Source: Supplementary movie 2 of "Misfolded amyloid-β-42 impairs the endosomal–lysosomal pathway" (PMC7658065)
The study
The authors add prepared forms of the Alzheimer's-associated peptide Aβ42 to primary rat hippocampal neurons, grown on a layer of astrocytes, and use live fluorescence imaging to test what happens to the peptide and to the cells.

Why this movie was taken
It belongs to the experiments with a pH-sensitive tag. Aβ42 was conjugated to the dye CypHer5E, left for 2 h to assemble into oligomers, and applied to the neurons (10 µM in the matching figure). CypHer5E fluoresces most strongly in acidic surroundings and weakly at neutral pH. Single panel: the grey image is transmitted light, and red is taken to be the CypHer5E signal (the file has no descriptive caption, so this comes from the text). Live confocal imaging at 37 °C, 63x oil objective. There are 11 frames, with a printed clock running from 0 to 120 min; the frame interval is not stated. Scale bar 25 µm.

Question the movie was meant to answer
Does the CypHer5E signal in the neurons change over time after tagged Aβ42 is added, and if so, when and where?

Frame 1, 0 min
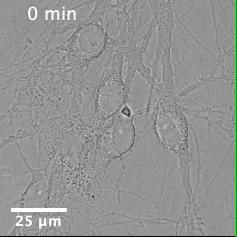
Hippocampal neurons constantly take in surface membrane and fluid by endocytosis, and the experiment asks whether Aβ42 oligomers enter this route and reach acidic compartments. In neurons generally, proton pumps (V-ATPases) acidify the endosomes as they mature, from roughly pH 6 in early endosomes to below 5 in lysosomes, where proteases degrade the cargo. CypHer5E-tagged peptide should therefore stay dim in the neutral medium or on the plasma membrane and brighten once it is inside acidic organelles.

At 0 min the neurons look healthy. Their cell bodies have smooth, continuous outlines around large pale nuclei, some with a visible nucleolus, and their dendrites and thin neurites run unbroken, without obvious beading. The flatter, granule-rich cell among them is probably an astrocyte of the supporting layer, which could also take up peptide.

No CypHer5E signal is visible in any cell body or neurite, so there is no detectable acidified peptide yet. This does not show that peptide is absent from the cell surface, because oligomers bound there at neutral pH would be nearly invisible. The dense particle wedged between two neurons also lacks signal; it may be debris or a peptide clump, and transmitted light cannot tell which.

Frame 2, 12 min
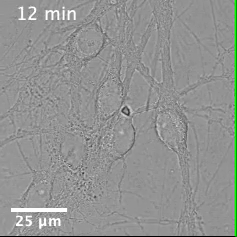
At 12 min the cells have not yet built up enough acidified Aβ42 to detect: no CypHer5E signal appears in any soma, neurite or the granule-rich cell. In other cells, endocytosed cargo enters early endosomes within minutes and usually takes tens of minutes to reach lysosomes. Because CypHer5E already brightens at mildly acidic pH, a few early endosomes could be carrying peptide below the detection limit. Slow binding or slow uptake of the oligomers would look the same.

The cells are alive and trafficking. In the probable astrocyte, granules around the nucleus have changed their arrangement, as expected if motors carry organelles along microtubules, though a slight focus change may add to this. These granules are unlabelled, so their movement is not evidence of Aβ42 uptake. The neurons keep smooth somata, clear nuclei and continuous neurites that shift only slightly, so there is no visible acute toxicity.

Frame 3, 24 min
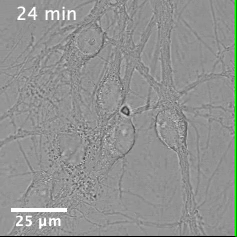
At 24 min the neurons still hold no detectable acidified Aβ42: CypHer5E signal is absent from the somata, neurites and probable astrocyte. Cargo taken up right after peptide addition would usually have reached acidic endosomes by now, so transit time alone explains the absence less well. Oligomers may bind slowly or enter inefficiently, so that peptide must accumulate before it shows. The cells cannot settle this yet, because the signal is completely blank, without even background noise, so a display cut-off has probably hidden any dim, already labelled endosomes.

The cells keep remodelling. In the probable astrocyte, granules are again rearranged and now outline the nucleus more sharply, consistent with continued organelle transport, though focus may contribute. Thin neurites below the neurons have changed course slightly, as flexible, growing or weakly attached processes do. Neuronal somata and nuclei keep their shape and the main dendrites stay unbroken, so the peptide has caused no visible structural damage so far.

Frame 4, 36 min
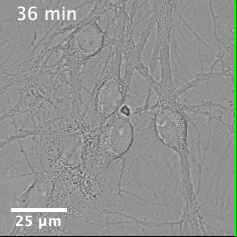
The first hint of acidified Aβ42 may be appearing. One very faint CypHer5E point lies in granular cytoplasm on the side of the neuron below the dense particle that faces the probable astrocyte. Its size and place would fit one endosome or lysosome whose peptide load has just passed the detection limit, and organelles of this kind commonly gather near the nucleus. However, a single dim point could be noise, and the two cells overlap here, so neither uptake nor its owner is certain until the signal persists or others join it. The remaining somata and neurites show none. Gradual loading would fit, but dimmer labelled organelles may lie hidden below the display cut-off, so the start and rate of uptake stay open.

The same neuron has drawn its free edge inward by about 1 µm, and the lower margin of its soma is more sharply curved. This is probably ordinary cortical remodelling or a small shift on the astrocyte layer, perhaps with some focus change. Its nucleus and process remain intact, so this does not indicate toxicity.

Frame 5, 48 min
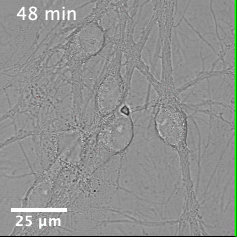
Acidified Aβ42 is now becoming detectable as separate points, which makes the faint point at 36 min more credible as an early sign of uptake. The neuron below the dense particle has two dim CypHer5E puncta in the granular cytoplasm beside its nucleus, and another lies near the dendrite base of the large neuron to its right. The clearest signal, however, is in a granule cluster away from the neuronal somata, with a fainter point just above the probable astrocyte's nucleus, so glia may be taking up peptide too.

Scattered puncta fit peptide concentrating in individual endosomes or lysosomes, rather than leaking through damaged membrane into the near-neutral cytosol, where the dye would stay dim. They remain few and weak, probably the brightest organelles of a larger population still below the display cut-off, so gradual loading fits but its starting time does not show.

The same neuron's lower margin has straightened into a tapered process, while the probable astrocyte's granules have rearranged again. Somata and main dendrites remain intact, so the signal first appears without visible injury.

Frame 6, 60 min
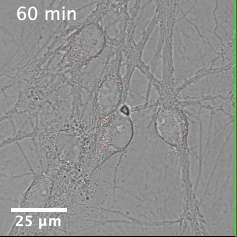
Acidified Aβ42 now appears in several neurons at once, mainly in their cell bodies. The uppermost neuron, which had no detectable signal at 48 min, has a cluster of fine CypHer5E puncta in the granular cytoplasm on one side of its nucleus. The neuron below the dense particle has gained groups beside its nucleus, including at its border with the neuron above, where ownership is unclear. The large neuron to the right has several puncta, while the neuron above the particle has one punctum at its nuclear rim, the brightest of all. The nuclei look unlabelled.

This one-sided, perinuclear pattern fits late endosomes and lysosomes, which in neurons often gather near the nucleus after dynein-driven transport. The jump within 12 min probably means that many organelles, loading in parallel, crossed the display cut-off together, which exaggerates its abruptness. Faster uptake or a small focus change could also contribute. Further acidification would add less, because the dye is quenched by neutral rather than mildly acidic pH (pKa about 7; PMC4927297).

The isolated granule cluster keeps its spot, but neuronal somata now dominate, so the earlier hint of glial uptake carries less weight. Somata and main dendrites remain intact.

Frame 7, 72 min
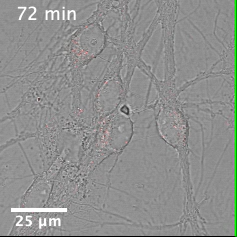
The neurons keep building up acidified Aβ42. In the uppermost neuron and the one below the dense particle, CypHer5E puncta are brighter and more numerous in the same cytoplasm beside the nucleus that was labelled at 60 min. This continuity makes noise or a passing focus change a poor explanation, and suggests that late endosomes and lysosomes there are receiving and retaining peptide faster than they clear its dye. Further acidification can add only modestly for peptide already in endosomes near pH 6, where a dye with a pKa of about 7 (PMC4927297) is close to full brightness.

More of each cell is now involved. The neuron above the particle, with one clear spot before, has several in the thin cytoplasmic rim around its nucleus. The large neuron has gained puncta along one side of its soma, with faint ones at its dendrite base; these could be endosomes travelling toward the soma, but direction cannot be read at 12 min intervals.

The granule-rich probable astrocyte has only sparse, dim points, so acidified peptide still favours neurons, at least in this focal plane. Somata and main dendrites remain intact.

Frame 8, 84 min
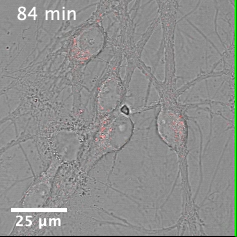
The neurons are now concentrating acidified Aβ42 into brighter organelles beside the nucleus. In the neuron below the dense particle, CypHer5E spots are about as numerous as at 72 min, but the strongest have become roughly twice as bright. With no drop in their number, fusion of late endosomes and lysosomes has no direct support; continued loading explains the change more simply, and tight clustering or a slight focus change could add to it. The uppermost neuron and the large neuron also brighten within the same one-sided patches, so these compartments are still gaining signal faster than they lose it. The lowest neuron shows its first few faint points along its nucleus and margin.

Acidified peptide now also shows in proximal dendrites: spots lie where a process leaves the uppermost neuron, above the soma over the particle, and along two dendrites of the large neuron. Dendrites may be internalising peptide locally and sending it somaward, or receiving organelles from the soma; direction is not resolved.

The probable astrocyte remains sparsely labelled despite its abundant granules. Neuronal outlines and main dendrites stay intact, so accumulation still precedes any visible injury.

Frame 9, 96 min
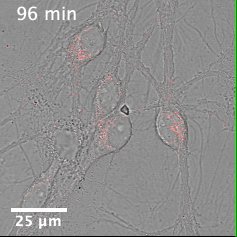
The neurons continue to accumulate acidified Aβ42, now in more organelles per cell. The uppermost neuron has brighter CypHer5E puncta over a wider arc beside its nucleus, and the large neuron has a denser cluster, with nearly twice its signal of 84 min. The neuron above the particle now has puncta around much of its thin perinuclear rim, with a group where its dendrite leaves. The faint points along the nucleus of the lowest neuron have strengthened, so uptake is probably general, with each cell loading at its own pace.

In the neuron below the particle, the strongest spots have dimmed while the whole patch has widened and gained about a quarter more signal. The bright organelles of 84 min were therefore not a lasting end product; moving, regrouping organelles or a focus change explain this better than fusion.

Spots at the large neuron's dendrite base have increased, while the isolated dendritic spots of 84 min have gone or moved. This fits mobile endosomes, but not a proven somaward flow. The probable astrocyte stays sparsely labelled, and neuronal somata and main dendrites remain intact.

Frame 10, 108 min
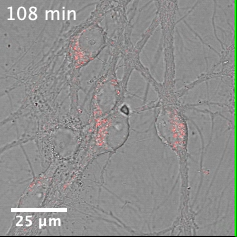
The neurons are packing acidified Aβ42 more densely beside their nuclei. In the neuron below the particle, scattered CypHer5E puncta have become a compact band of still separate spots, continuous with signal at its border with the neuron above. The signal here has about doubled since 96 min, while the uppermost and large neurons gained only about a tenth to a fifth. Clustering alone would not double it, so further loading, or a focus shift that favours this band, must add to it. The lowest neuron now has clear puncta at one end of its nucleus, supporting staggered loading across cells.

Spots at the large neuron's upper dendrite base have faded while its soma stays strongly labelled. This would fit organelles moving somaward, but a focus shift, suggested by the sharper nucleolus in the uppermost neuron, could also remove them. A row of puncta has become clear between the probable astrocyte and the lowest neuron, where ownership is unclear.

The neuron below the particle has drawn in its free edge by about 1 µm, continuing a slow inward movement of its lower margin, while the large neuron's outline holds still. Local cortical tension or weak attachment is a likely cause. Its nucleus and the main dendrites remain intact, so injury is not evident.

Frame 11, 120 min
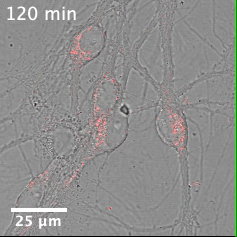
The neurons are still gaining acidified Aβ42, but unevenly. The CypHer5E clusters in the large neuron and the uppermost neuron rise by roughly a quarter and a seventh, while the packed band in the neuron below the particle stays about level. In the uppermost neuron, the flank of the nucleus that carried only scattered puncta is now more strongly labelled. Loading may be slowing in some cells, but one interval cannot establish a plateau.

The large neuron again has faint spots at its upper dendrite base, so their loss at 108 min is weak evidence for somaward flow; moving organelles or focus explain it better. The row of puncta between the probable astrocyte and the lowest neuron now extends toward the tapered process of the neuron below the particle, so it probably lies in that process, though glia overlap there. Isolated spots away from the somata could be in thin neurites or extracellular aggregates.

The neuron below the particle keeps drawing in its free edge, about 2 µm since 96 min, partly because its nucleus shifts the same way; the large neuron does not. This may be ordinary motility, and without an untreated control it cannot be tied to Aβ42. Nuclei remain largely unlabelled, and somata and main dendrites intact. Over two hours, the movie therefore supports gradual, mainly somatic accumulation in acidic organelles without visible structural injury; it does not show whether the peptide is degraded.

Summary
Hippocampal neurons take in surface membrane and fluid by endocytosis and move the cargo into organelles acidified by proton pumps. CypHer5E-Aβ42 stays dim at neutral pH, so its signal mainly reports peptide that has reached acid, not total binding. From 0 to 24 min the neurons showed no detectable signal. A doubtful point at 36 min and a few puncta at 48 min were followed at 60 min by clusters in several somata. Through 72-108 min the neurons gained more and brighter puncta, mostly in cytoplasm beside the nucleus, with fewer in proximal dendrites. By 120 min the lowest neuron and a process-like row were also clearly labelled; the large and uppermost neurons were still brightening, while the band in the neuron below the particle had levelled off. This pattern fits gradual loading of late endosomes and lysosomes, although no organelle marker confirms their identity. One neuron slowly drew in its free edge, but somata and main dendrites stayed intact. The movie does not show whether the peptide is degraded.

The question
Yes: the neurons' CypHer5E signal rises over time. The movie answers this clearly for detectable signal and its broad location. It is absent at 0-24 min, uncertain at 36, sparse at 48, present in several somata at 60, and strong by 96-120 min, when the total is still rising by about a fifth per 12 min. Most lies in perinuclear puncta, often on one side of the nucleus, with less in dendrites and almost none over nuclei. It answers only partly when and how uptake occurs. The early frames are completely blank, without even noise, so a display cut-off probably hides dim organelles, and the apparent lag and sudden onset cannot be read as a true delay in entry. Brightness combines peptide amount with pH, although a dye with a pKa near 7 (PMC4927297) is already close to full brightness in mildly acidic endosomes, so later rises more likely reflect amount. One focal plane with no untagged-dye or monomer control cannot show that uptake depends on Aβ42 or its oligomeric state.

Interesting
First, the granule-rich probable astrocyte stays sparsely labelled beside loaded neurons: by 120 min the signal per area over its granules away from the row of puncta is about a tenth of that in the uppermost soma, and the isolated granule cluster hardly changes after 48 min. Glia, including astrocytes, can take up a pH-sensitive Aβ42 (PMC8372545), so neurons here may bind or retain oligomers better, or astrocytes may hold peptide at higher pH. I am moderately sure of the difference, but not of cell identity. Cell-type markers, z-stacks and a pH-insensitive tag would test it.

Second, neurons load unevenly: the uppermost has a cluster by 60 min, whereas the lowest shows faint points from about 84 min and clear labelling only by 108 min. They may differ in surface binding, endocytic rate or synaptic activity. The difference is fairly clear, its cause speculative, and focus may contribute. Tracking many neurons in 3D while silencing or stimulating activity would help.

Third, the neuron below the particle changes shape while the large neuron's outline holds still. Its lower margin varies early, tapers into a process by 48 min and then draws in, so that its free edge ends about 3-4 µm inward, about half of it from a shift of the whole cell. A row of puncta lies along the apparent course of the process by 120 min. This could be process remodelling with organelle transport, but overlap makes ownership uncertain. A membrane label, faster imaging and vehicle-treated controls would separate normal motility from an Aβ42 effect.

